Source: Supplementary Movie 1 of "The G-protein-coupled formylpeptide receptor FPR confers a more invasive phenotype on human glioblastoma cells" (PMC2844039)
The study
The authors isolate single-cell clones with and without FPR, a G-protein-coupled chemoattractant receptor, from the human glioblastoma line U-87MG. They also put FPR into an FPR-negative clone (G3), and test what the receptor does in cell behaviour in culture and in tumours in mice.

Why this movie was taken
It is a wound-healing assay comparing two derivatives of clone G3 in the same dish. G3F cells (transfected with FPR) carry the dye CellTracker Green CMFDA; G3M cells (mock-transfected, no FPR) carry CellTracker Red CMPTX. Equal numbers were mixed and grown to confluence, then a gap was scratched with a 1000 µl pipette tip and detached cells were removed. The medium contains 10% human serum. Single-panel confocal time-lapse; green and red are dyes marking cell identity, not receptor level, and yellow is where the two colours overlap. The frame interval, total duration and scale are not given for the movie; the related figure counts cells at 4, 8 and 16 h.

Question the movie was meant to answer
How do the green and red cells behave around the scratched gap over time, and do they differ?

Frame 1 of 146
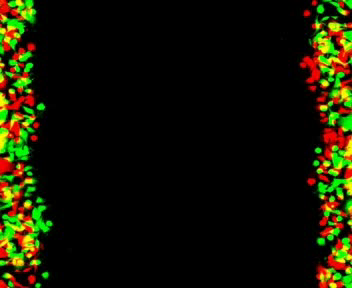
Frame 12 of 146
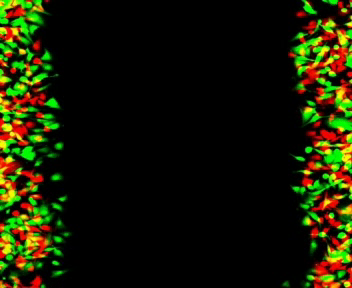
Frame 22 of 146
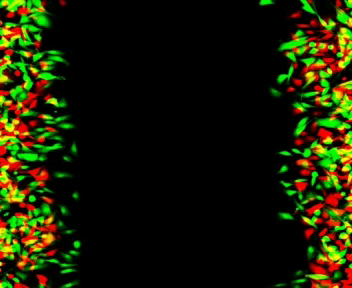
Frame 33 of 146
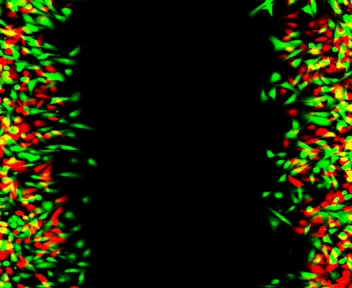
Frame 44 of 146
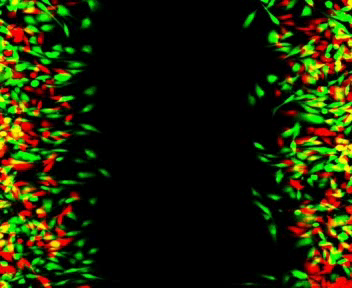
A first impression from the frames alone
The CMPTX (G3M) picture is the CMFDA (G3F) picture turned through half a turn, not a second population. At frame 1 the protruding CMPTX cluster high on the right margin matches, after a half turn, the CMFDA cluster low on the left margin. The isolated CMPTX cell on the right margin matches a CMFDA cell on the left. At the end, the large CMPTX mass inside the right margin matches the diffuse CMFDA mass that sat inside the left margin about eleven time points earlier. Two different cell populations would not share positions, shapes and tracks under rotation. The movie therefore has no independent FPR-negative control and cannot show whether FPR speeds gap entry. It cannot tell how the duplication arose, and it says nothing about other data in the paper. Basis: matching seen in frames; the consequence is inference.

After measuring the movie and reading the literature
Movie's red control cells are copied green cells
In this wound-closure movie the red "receptor-free" cells are the green "receptor-bearing" cells, almost always turned upside down and shown at earlier times, so the movie cannot show that the receptor speeds cells into the gap.

Limits first: this is one movie. There is no second movie, raw file or testable figure panel, so the cause, and every other dataset in the paper, are untested.

The movie is offered as a race in one dish: green glioblastoma cells carrying the receptor FPR against red cells without it. Green leads and red follows, which reads as the receptor speeding entry into the wound. That needs red and green to be different cells. In this file they are not.

The 146 frames contain 42 distinct time points. In all 42, red matches a green image or a pair of them: 30 are one green image turned half a turn, 11 are near-averages of two neighbouring green images turned, and one is unturned. The unblended matches reach r=0.957-0.982, while most neighbouring green images resemble each other at only 0.6-0.7 and mirror flips never pass 0.11. 

The timing is as telling as the rotation. Up to time point 21 red runs through green time points 1-11 at half speed. From 22 it runs at normal speed, ten behind. Frames 101-104 are green frames 65-68 in place, not rotated, which explains the sudden jump there. Bleed-through, compression or a turned detector cannot do all this.

Could a few real red cells hide underneath? Of 9,032 red peaks, 590 (6.5%) were not explained by the mapped green image, in a test that recovers 280 of 310 planted red-only cells. Those 590 are faint: 70 lie on dimmer mapped green peaks and 520 on bright green of the same frame, consistent with channel leakage; none is left. That sorting was done afterwards, and a simpler peak match found only 75-87% agreement, so a few dim red-only cells cannot be ruled out.

The apparent biology follows. Green occupies 2.75 times the gap area of red at time point 14 and 1.22 times at the end; against its source time the ratio is 0.99-1.04, though at time point 7, with almost no cells in the gap, it does not fit. 

That green is the source is inferred: it has unique images to the end and red contains mixtures. A mistake in preparing the movie is compatible with everything measured.

The paper presents the movie as G3F and G3M cells. Figure 3 is too coarse to test; its counts, and the separate migration assays, are not addressed here. Rotated image reuse is a known kind of problem (PMC4941872). I found no notice for this paper, but could not search PubPeer. The original two-channel files would settle the cause; a dye-swapped repeat would test the biology.

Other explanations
1. Dye bleed-through. For: same-frame green contributes about 5-11% weight to red and accounts for 520 faint red peaks; channel leakage, optical or codec, is real but minor. Against: it cannot rotate an image or carry images from 1-11 tps earlier. As main cause <0.01.
2. Codec ghosting or repeated frames. For: heavy compression, many repeats. Against: cannot rotate one channel; green never matches its own rotation (<=0.088). <0.01.
3. Chance, or shared scratch geometry. For: both colours fill two margins. Against: flips keep that geometry but reach only 0.11. <0.001.
4. One set of cells in two detectors, one turned. For: gives rotation. Against: not half speed, near-averages, a 10-11 tp lag, or unrotated tp 30. <0.01.
5. Red is the source. Against: green has unique later images and red has mixtures. About 0.01.
6. Assembly or upload error confined to the movie, real G3M data elsewhere: fits all pixels; neither supported nor excluded, no probability given.

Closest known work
PMC4941872 (opened), nearest: survey of image duplication; its category II is micrographs or blots shifted, rotated or reversed, in 356 of 782 problematic papers. Same: rotated reuse of an image standing for another condition. Differs, and left as new: this paper, one colour layer of a time-lapse, with re-timing and blending. 
PMC4439437 (opened): later FPR1 glioblastoma study; passages read cite the source paper for FPR/GFAP only and do not mention the movie. 
PMC2844039 (source, opened): no mention. 
Six searches returned no correction, retraction or concern for this paper; the notices returned concern other papers (e.g. PMC11565604, not opened). PubPeer and the journal site could not be searched.

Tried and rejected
Flips (max 0.11); unrotated match (only tp 30); green as its own rotated copy (max 0.088); bleed-through as main cause; green tps as means of neighbours (rejected in those checked, except tp 41, r 0.915 with its neighbours' mean, so that one step may be interpolated in both layers). First mirror control in a check discarded as trivial because its weight falls to about zero; replaced in a check. Testing Figure 3A for the same copying: not possible.

